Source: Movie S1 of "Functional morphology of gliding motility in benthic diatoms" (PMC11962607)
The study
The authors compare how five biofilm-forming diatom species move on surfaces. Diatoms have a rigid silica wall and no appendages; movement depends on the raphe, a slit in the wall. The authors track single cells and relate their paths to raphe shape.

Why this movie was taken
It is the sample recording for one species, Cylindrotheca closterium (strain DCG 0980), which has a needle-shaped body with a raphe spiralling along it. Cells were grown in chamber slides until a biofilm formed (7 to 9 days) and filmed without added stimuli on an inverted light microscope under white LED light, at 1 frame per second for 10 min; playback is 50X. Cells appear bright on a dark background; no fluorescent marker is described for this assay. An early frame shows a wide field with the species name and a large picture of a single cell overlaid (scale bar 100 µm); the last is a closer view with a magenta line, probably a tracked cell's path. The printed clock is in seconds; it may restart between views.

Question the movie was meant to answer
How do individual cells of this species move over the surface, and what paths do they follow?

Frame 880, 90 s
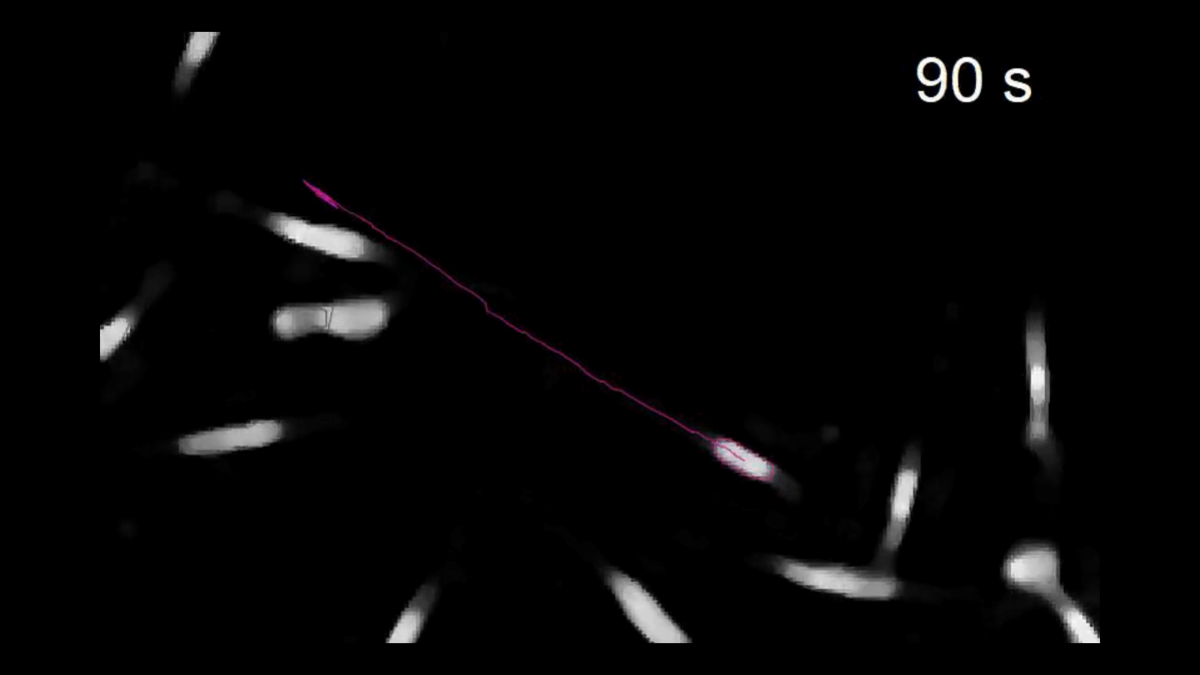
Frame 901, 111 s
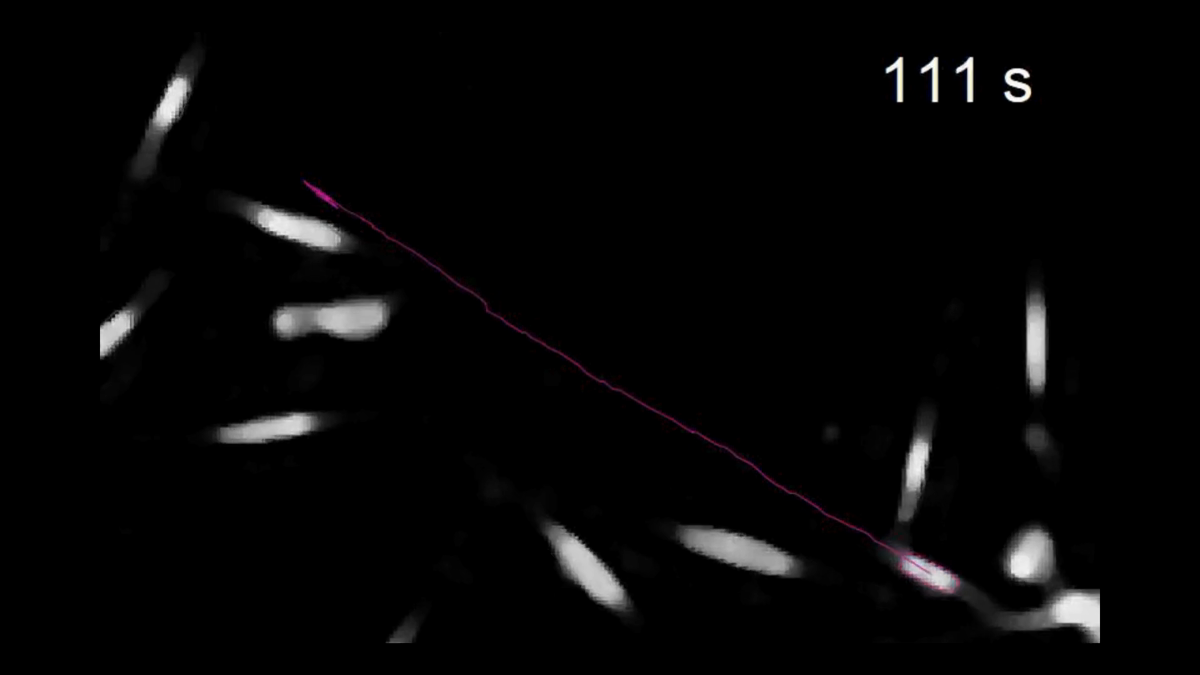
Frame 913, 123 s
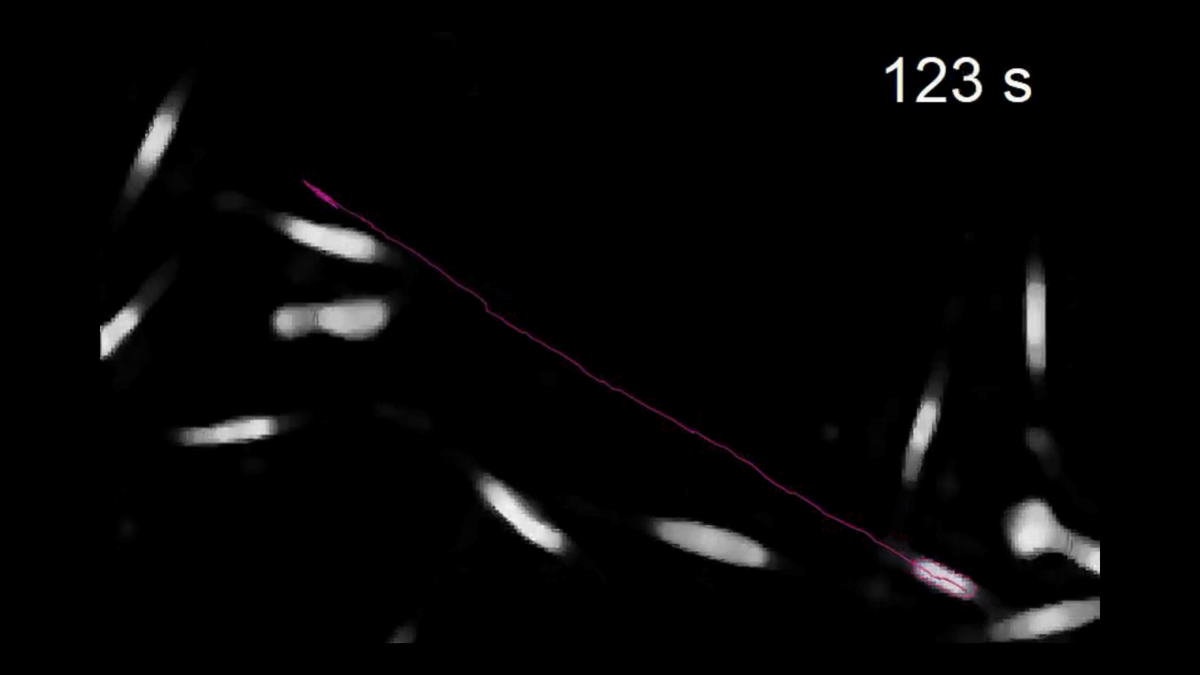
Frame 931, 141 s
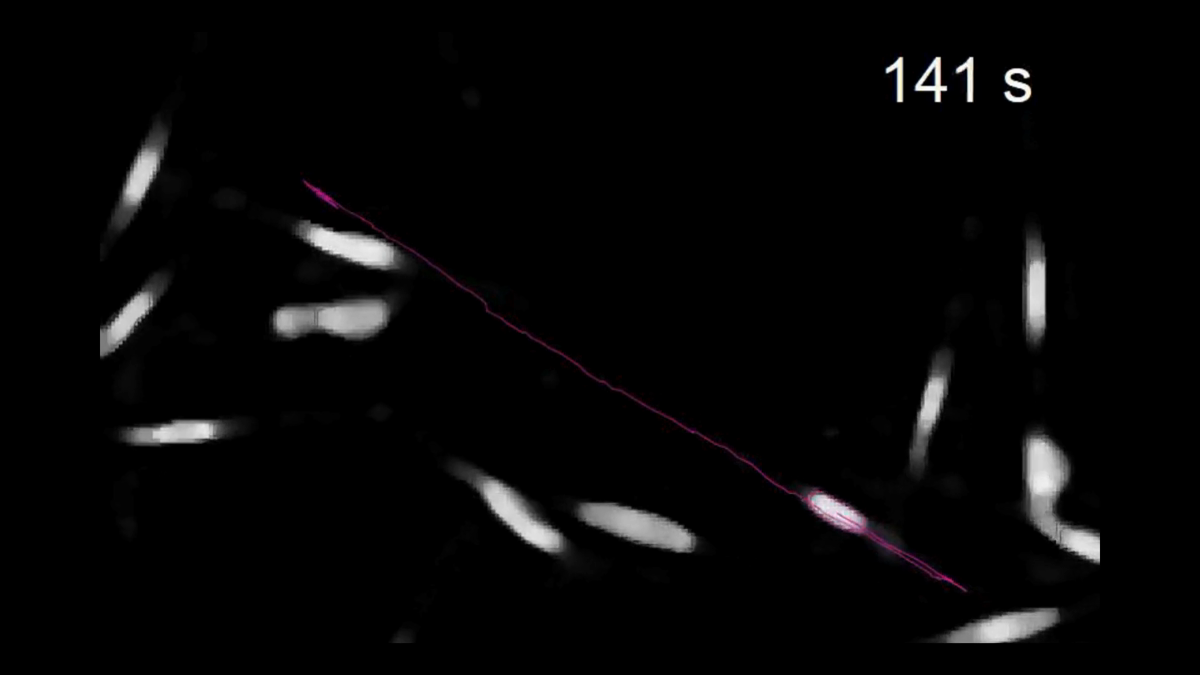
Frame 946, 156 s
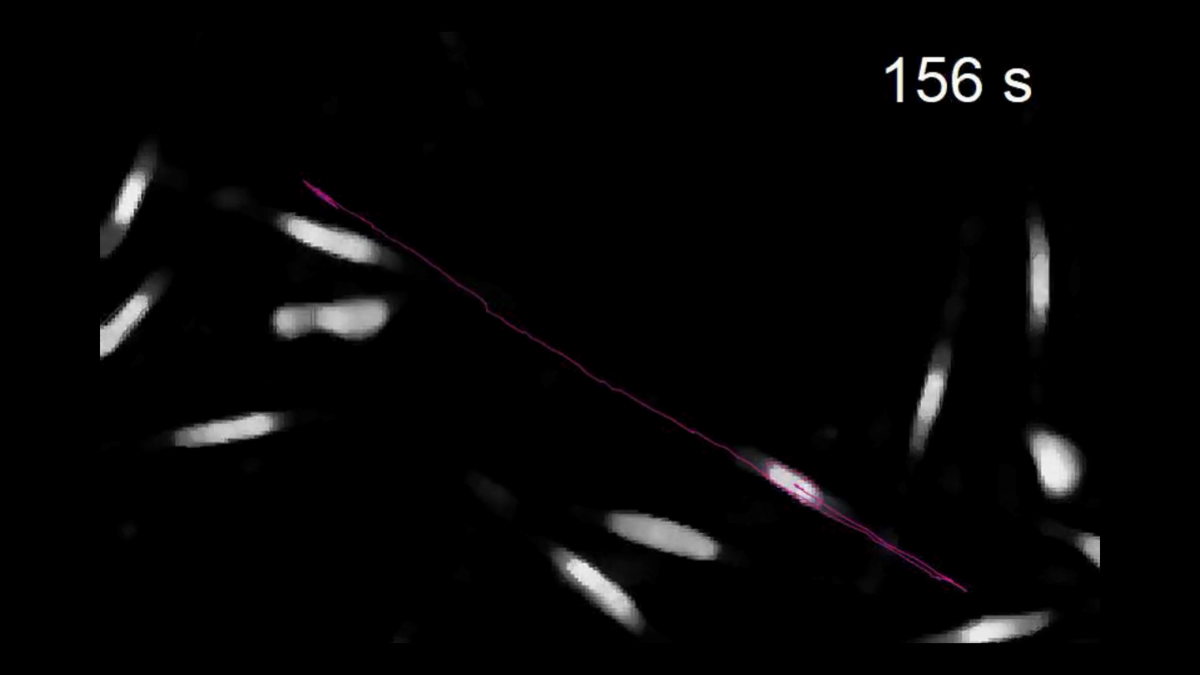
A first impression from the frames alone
A rounded body is moved about 20 µm and then left behind at a fixed small spot. Seen: a bright rounded body, with an elongated cell attached, shifts roughly 20 µm along the edge between about 102 and 141 s. It stops where a small dim spot had been stationary, the attached cell separates by about 144-156 s, and the body then stays nearly fixed for the rest of the movie. It also changes from round to teardrop-shaped. The notes describe the separation but not this displacement. Established: raphid diatoms can move adhering particles along the raphe. Inference: a gliding cell may have pushed, towed or raphe-transported a rounded cell or aggregate until it stuck to another deposit, a way for cell traction to rearrange biofilm material. The body could instead have moved itself.

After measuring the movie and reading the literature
A rounded body moved among gliding diatoms
In a crowded diatom film, one rounded body touching a needle-shaped gliding cell was carried about 20 micrometres in 42 seconds, came to rest against a small fixed spot, and stayed after the cell backed away; what moved it is not proven.

A rounded body in this Cylindrotheca film really is moved and left behind, but the cause is not shown. Contact with a neighbour does not by itself predict movement: only 1 of 4 contact episodes that could be measured before and after shifted a body by more than 3 µm, and that one is this event. Another body, R5, was touched three times and stayed within about 1 µm. A third, R3, jumped about 6 µm with no contact detected at the same threshold.

The observation itself is firm. The close view is an enlargement of the wide view (match 0.985), so the uncropped event is in the same file. The body sits almost still for about a minute, moves 20.6 µm net between 102 and 144 s, then stays put to within about half a pixel for over six minutes. Of 6 rounded bodies tracked, this is the only one to move so far; 4 moved no more than 1.7 µm, so drift is excluded. It stands alone at threshold mid-journey and at the end, so it is not an overlap of passing cells.

The scene is more crowded than first described. An upright cell lay against the body at the start and glided away. A second needle cell touched it from about 54 s. A third crossed at about 96-120 s, as the second swung and the body rotated. From 123 to 138 s the body and second cell travelled as a joined object of constant length. The body reached a fixed dim spot, the cell backed off, and the body stayed, its pointed end at the spot.

The likeliest reading, at about even odds, is that the attached neighbour shoved or swept it and then reversed. That is inference. The path is well off the cell's axis, so a straight push is not enough. Transport along the raphe is not supported. Towing by the upright cell seemed attractive because their separation stayed at 65.6 ± 2.1 px, but steps were uncorrelated, the separation was later exceeded, and 28% of co-directional pairs are as steady. The body could be a living cell moving itself.

No clear case appeared in four other movies. The source paper's opened figures, supplement pages and searched text do not report it. Gliding Nitzschia are known to push and rotate stationary diatoms and reverse on collision. What is left is one measured example in Cylindrotheca, with rest at a deposit as a single coincidence.

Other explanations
1. Self-movement of a living rounded or end-on Cylindrotheca (about 20%). For: area and summed signal (170-205 px, 28-37k) lie within the single-cell range (median 148 px, 24k); it rotated; speed is within the species' range. Against: nearly still for 54 s before and over 400 s after; moved only while crowded.
2. Towing by mucus or a faint trailing end of the upright cell, or retraction to the spot (about 20%). For: path along the upright cell's axis until 138 s; separation rose from 31 to 65 px, then held at 65.6 ± 2.1 px at 102-138 s; spot has a tail toward the body with very faint signal between; last jump was toward the spot. Against: step correlation -0.14 (15 steps); separation later reached 73.7 px with the body almost still; and the plateau is not special: 28% of 92 co-directional moving pairs (11% of all 666) hold separation as steadily (that test linked tracks simply and used 2D positions).
3. An unseen contact or flow (about 7%). For: R3's jump without visible contact; cell tips are faint. Against flow: other bodies stayed put.
4. Artefact, swapped objects or overlap (about 3%). Against: continuous uncropped track, lasting new position, still bodies.

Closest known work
Nearest: PMC10547550 (opened, passages). Gliding non-photosynthetic Nitzschia push one another; an impacting cell can push a stationary diatom laterally and rotate it until it passes; collisions often trigger reversal; about 800 pN on a pipette; EPS tether of 3-4 µm before snapping. Same: displacement and rotation of a near-stationary object beside a gliding cell, with reversal. Different: species, a rounded body, the measured 20 µm shift, and rest at a fixed spot.
PMC11420354 (opened, passages): summarises beads moving along the raphe, elastic snapping of EPS strands, and Harbich's particles showing strain in the matrix. Different: here the body stays at a tip.
PMC8217010 (opened, passages): Cylindrotheca pairs and clusters, cells attaching to beads; no displacement found.
PMC13056149 and PMC6517400: search abstracts only, not opened.
LEFT AS NEW: one Cylindrotheca example of a rounded body lodging against a deposit; the cause is not established.

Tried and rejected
Drift and zoom artefact: rejected. Confused objects: rejected. Raphe sliding: not supported (constant joined length). Towing: the constant separation looked striking, but step correlation was -0.14, it was later exceeded, and unrelated co-directional pairs match it in 28%; kept only as a rival. Contact as sufficient cause: rejected, 1 of 4 measurable episodes; the area-based contact test can miss faint tips and counted the start of the clip as unmeasurable. R3's jump as a repeat of pushing: not supported, no merged contact, cause unclear. The first wide tracking gave poor areas when objects merged; replaced in a check. The 'dot' and 'peanut' seeds in a check missed their objects and are not used. The 11-px 'gap to body' values before 144 s in a check are the mask limit and were not used.

